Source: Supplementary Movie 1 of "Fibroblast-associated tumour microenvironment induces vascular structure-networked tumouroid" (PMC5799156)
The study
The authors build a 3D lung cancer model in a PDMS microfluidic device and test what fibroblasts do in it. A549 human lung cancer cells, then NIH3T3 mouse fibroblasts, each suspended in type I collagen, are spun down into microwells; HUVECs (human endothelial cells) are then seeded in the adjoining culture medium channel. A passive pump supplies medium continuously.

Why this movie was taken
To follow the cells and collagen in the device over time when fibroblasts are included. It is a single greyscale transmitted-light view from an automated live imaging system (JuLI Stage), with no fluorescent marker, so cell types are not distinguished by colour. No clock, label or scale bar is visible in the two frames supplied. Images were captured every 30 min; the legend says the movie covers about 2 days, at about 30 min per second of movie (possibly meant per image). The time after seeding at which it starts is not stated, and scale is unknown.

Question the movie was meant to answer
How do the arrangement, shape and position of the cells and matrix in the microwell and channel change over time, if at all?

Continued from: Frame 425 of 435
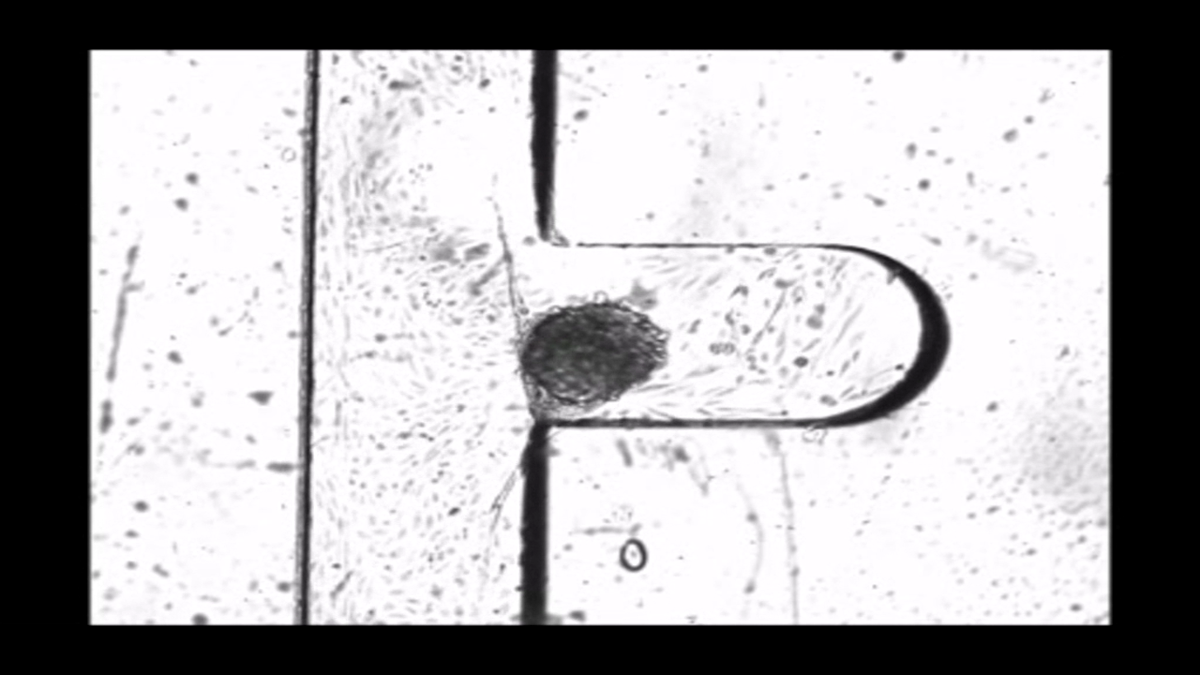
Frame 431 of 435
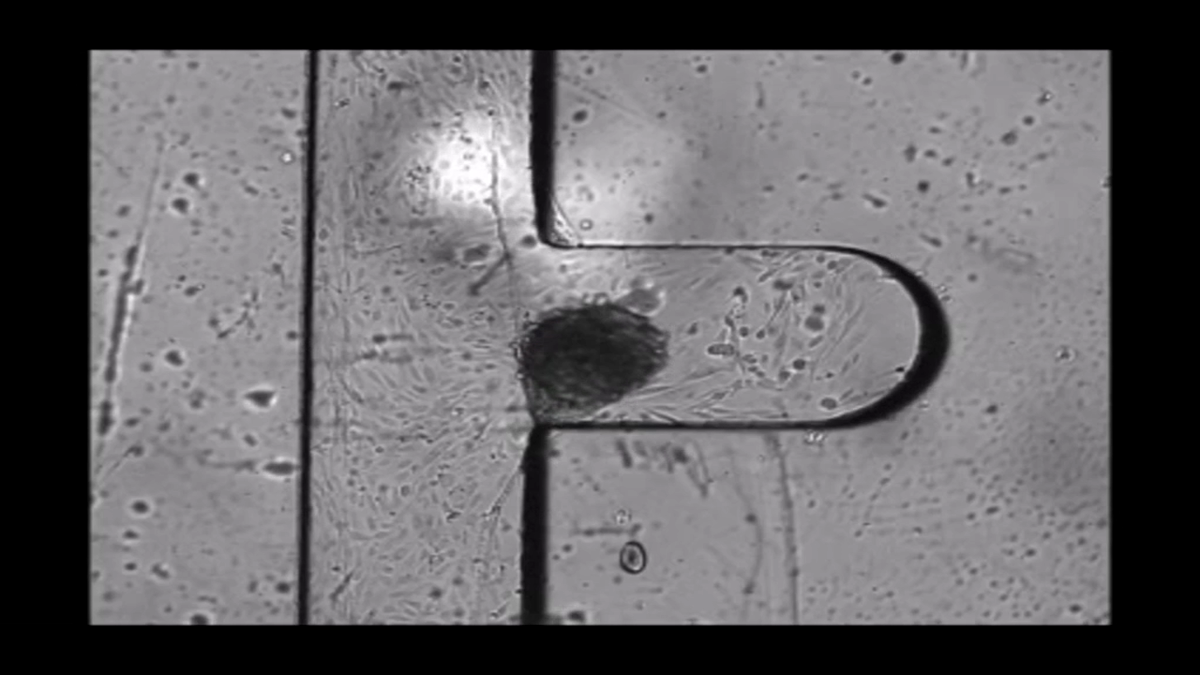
The compact tumour–fibroblast body has essentially stopped moving: its outline, length and place at the mouth hold, and so do the adjoining lobe and the cell-filled wedge that anchors it. That fits traction balanced by packed cells and collagen. The exposure and focus changed, so its darker interior and the fainter strand beside it do not show compaction or release.

The new contrast shows that much of the apparently empty space is occupied. Elongated cells lie between the mass and the opposite well wall, probably fibroblasts left behind or migrating. In the channel, the HUVECs form a dense, largely elongated layer that extends around the still overexposed patch, so the sparseness noted there was at least partly lost contrast. Deeper in the well, spindles and rounder cells persist, without clear division.

The cluster at the far mouth corner lies in a thin wedge outside the well wall. A wedge with rounded bodies was already there in the earliest images, so it is probably cells or gel caught in a gap beneath the PDMS during loading, not recent migrants. Mass, lobe, strand and loose cells match frames 2–6 cell for cell, so those opening frames show this same late image.

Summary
Cells spread in the collagen, pull it off the well walls and gather it at the mouth. Frames 1–8 show the late state (frames 1 and 2–6 repeat the last two images), so the sequence starts at frame 9. It holds 71 distinct images: 35 h at 30 min each, or up to 48 h if "about 2 days" is exact. The ranges below use both.

At first, rounded cells lay dispersed behind a bowed collagen boundary while HUVECs shifted modestly in the channel. By frame 83 (6–8 h), many cells had elongated and the gel was leaving one side wall. By frame 155 (12–16 h), the far end was clear of the end wall. The fast phase followed: between frames 192 and 245 (15–27 h), within nine image steps, the free end made about 60% of its whole journey as the boundary straightened across the mouth. After a brief pause the tissue rounded into a dense body, roughly half its starting length, that moved slightly into the channel and nearly stopped by about frame 395 (32–44 h).

Fibroblast actomyosin traction is the probable motor: elsewhere, cell-free collagen does not compact and disrupting actin halts compaction (PMC6650198). The mouth anchors set its direction, and A549 cohesion may help. Spindle cells remained in the vacated well. HUVECs became slightly more elongated, without a clear rise in number.

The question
The arrangement changes greatly: dispersed cells and collagen become one compact mass at the mouth, beside an attached endothelial layer. Frames 18, 83, 234 and 431 show this sequence clearly. Shape also changes, with rounded cells becoming spindle-shaped and channel cells elongating a little, although focus and overexposure limit the channel reading.

The movie therefore answers clearly how tissue shape and position change, but only partly how each cell type and the matrix rearrange. Unlabelled cells cannot be assigned with confidence, and collagen is inferred from boundaries and strands. Without a fibroblast-free comparison or blocked contraction, this movie alone cannot show that fibroblasts cause the compaction.

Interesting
First, the gel releases from its walls in sequence, and the fast phase comes only after the far end is free; the surviving mouth anchors appear to choose where the tissue ends. In other work, collagen with NIH3T3 and tumour cells shrank more on one tether than on two (PMC12385777). Confidence is high for the sequence and moderate for the mechanism. Cutting the boundary or channel strand with a laser, changing wall adhesion, or adding blebbistatin would test it.

Second, spindle cells occupy the vacated well, but their number in its deepest part does not clearly rise between frames 234 and 431; the retreating mass mainly uncovers more of them. In the companion movie, which opens on the same late image, the well later fills with cells. They could be fibroblasts that held the device surface, dividing cells, or HUVECs that entered. Differently labelled cell lines, tracking and EdU would separate these options.

Third, the dark crescent thickens into a dome and merges with the cobbled mass. It was probably a centrifuged cell pellet or folded gel edge. I am fairly sure it became cellular, less sure how it began. Dense packing could limit oxygen and drug entry. Labelled cells, collagen reflection imaging, and hypoxia and viability probes would test this.

